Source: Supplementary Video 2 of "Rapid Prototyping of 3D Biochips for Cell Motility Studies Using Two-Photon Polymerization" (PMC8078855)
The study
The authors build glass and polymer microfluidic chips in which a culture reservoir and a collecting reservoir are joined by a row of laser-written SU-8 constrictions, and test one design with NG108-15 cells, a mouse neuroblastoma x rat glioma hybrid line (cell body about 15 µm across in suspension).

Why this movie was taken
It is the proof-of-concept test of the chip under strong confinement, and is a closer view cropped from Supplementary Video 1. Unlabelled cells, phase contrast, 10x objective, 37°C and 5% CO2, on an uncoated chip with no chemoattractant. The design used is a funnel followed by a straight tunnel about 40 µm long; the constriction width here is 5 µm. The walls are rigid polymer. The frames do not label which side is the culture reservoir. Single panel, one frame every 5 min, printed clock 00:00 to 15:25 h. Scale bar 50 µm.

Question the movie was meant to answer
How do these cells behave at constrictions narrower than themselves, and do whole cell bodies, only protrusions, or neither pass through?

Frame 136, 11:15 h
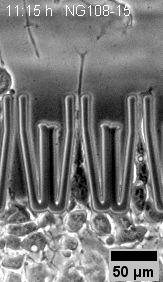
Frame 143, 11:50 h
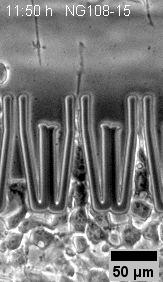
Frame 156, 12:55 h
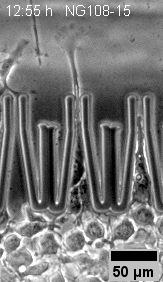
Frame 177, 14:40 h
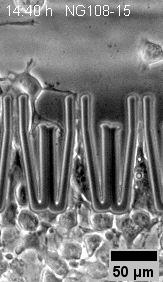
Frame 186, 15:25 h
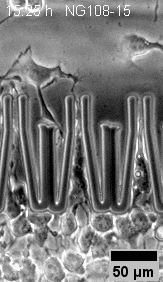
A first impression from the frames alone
Two-step passage: the process swells and widens before the body emerges within about 20 min. Frames: after hours with bodies held in the funnel, a swelling is near the exit at 12:35 and farther out at 12:45. The shaft is stouter with a fan-like tip at 12:55, looks fainter and broader at 13:10 while dark material fills the tunnel, and a granular body sits on its base by 13:25-13:35. Established: some migrating neurons move the body in jumps after a swelling forms in the leading process. Inference: this hybrid line may use a similar saltatory mode in a rigid 5 µm tunnel, so process calibre could predict passage better than process length. The right process spanned its tunnel but stayed slender, and its body retreated. The nucleus is unlabelled.

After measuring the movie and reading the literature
A cell's arm widens before its body exits
One cell's arm broadened outside a narrow tunnel about 45 minutes before its body came out, but of six tunnels with broad exits only two showed a body passing after, so broadening is not shown to predict passage.

What cannot be tested comes first: the nucleus, centrosome and myosin are unlabelled and nothing was inhibited, so a saltatory mechanism is untested. The test that could be run, width against outcome in other tunnels, went against calibre as a predictor: passage followed in 2 of 6 broad exits.

In the middle tunnel a cell held for hours in the funnel passed. A dark knob sat at the exit at frames 151-153 and was farther out at 154; the tip fanned at 156-158; the base splayed at 159-160; a granular body was outside by 161-162. The footprint beyond the exit, halo included, rose from at most 8.6 px before frame 153 to 10-11 px at 153-157 and 23-28 px with the body out. Walls did not shift. First knob to body took 45-50 min, not 20.

Two details fail. The tunnel was not darker than an empty-looking one, and the dark core did not thicken steadily: it widened at 153, narrowed at 154-157 and broadened at 158-161. The lead funnel cell was draining by 158-164, so late widening is probably the body arriving (inference). The early widening at 153-157 is not explained that way and remains in the first reader's favour.

Across Video 1, T3 and probably T2 passed after a broad exit, T2 after about three hours. T9 is the clearest counterexample: two hours at 10-15 px, then collapse, with two bodies still in the funnel. T7 stayed broad for six hours and its funnel body then moved back. T8 and T10 stayed broad for eight or nine hours with funnels occupied. Against this reading, funnel darkness also fell in T9 and briefly in T8 and T10, T8's blob finally left the exit, and T7's body may have rounded to divide. Some passage may therefore have been missed. The first reader's slender right-tunnel control is weak, because that process probably belonged to an outside cell.

The best account is growth-cone spreading followed by gradual body transfer. The known neuronal dilation lies close to the soma and holds centrosome and Golgi (review); this swelling lies beyond the tunnel. NG108-15 growth cones are known to collapse with or without retraction. The source paper's Fig. 5C shows this same process thread-like and then broad, at about frame 158, and its text reports repeated switching and the passage. Only the timing in one cell and a small tally in one field are left as new.

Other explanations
1. Neuron-like saltatory mode, a true dilation that the nucleus then enters (about 12%). For: order in T3. Against: swelling lies beyond the tunnel, about 50 µm ahead of the body, not near the soma; dark core narrows again at 154-157; T2's fan waited about 3 h. No nuclear marker.
2. Process calibre predicts passage (about 10%). Against: 4 of 6 broad exits had no evident passage. T9: 10-15 px for about 2 h (251-273), then collapse to a granular blob, two bodies still in the funnel to 325. T7: 16-37 px for over 6 h, then the funnel body moved back. T8, T10: broad 8-9 h with funnel occupied. For (weakening my reading): T9's funnel dark fraction fell 0.48 to 0.23 (237-253) and stayed 0.25-0.33, so some material may have passed; T8's fell to 0.21 at 215 and its blob moves off the exit at about 327, so a small cell could have passed; T10's dipped to 0.24 then recovered to 0.49; T7's body looks rounded when it retreats, so division is possible, and the outside process may be another cell's.
3. Two processes merging contributes (about 10%): parallel strands at 155-156, two cells stacked in the funnel.
4. Focus change (<3%): walls are unchanged and unshifted.

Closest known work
Nearest: PMC8078855, the source (opened): same event, thread/lamellipodium switching, body passage; not width against outcome.
PMC5532600 (opened, review): dilation/swelling precedes nuclear elongation and entry in migrating cortical neurons. Same order; differs in being near the soma, cyclical and organelle-defined.
PMC3705140 (opened at keyword passages): NG108-15 growth cones collapse with full or partial retraction (14 of 25) or without; fits fan/thread alternation and T9's collapse; no soma passage in the passages read.
PMC11790904 (opened at keyword passages): leading-process extension raises membrane tension and triggers somal translocation; not about calibre.
PMC7490296, PMC4289176: abstracts only. 
Left as new: only the timing in one cell and a 2-of-6 tally in one field.

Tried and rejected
Outside-body area jumped between 1,200 and 2,550 px by merging with neighbours; not used. Funnel dark fraction falls in T3's passage (0.51 to 0.29) but also in T7's retreat (0.41 to 0.17), T9 (0.48 to 0.23), and transiently in T8 and T10, and is erratic in T2 (0.2-0.46), so it does not classify outcomes; these were judged by eye. Not scored: T6 (5-11 px, then 1.6, then a body, with an outside cell arriving at frames 93-109), T5 (outside cell from 137), later T4 (10-36 px from 241, other cells at the exit), T11 (jumps from 0 to 32 px at 465, which looks like an arriving cell). T1 and T12 were seen only in kymographs. The footprint includes phase halo, an upper bound on width.

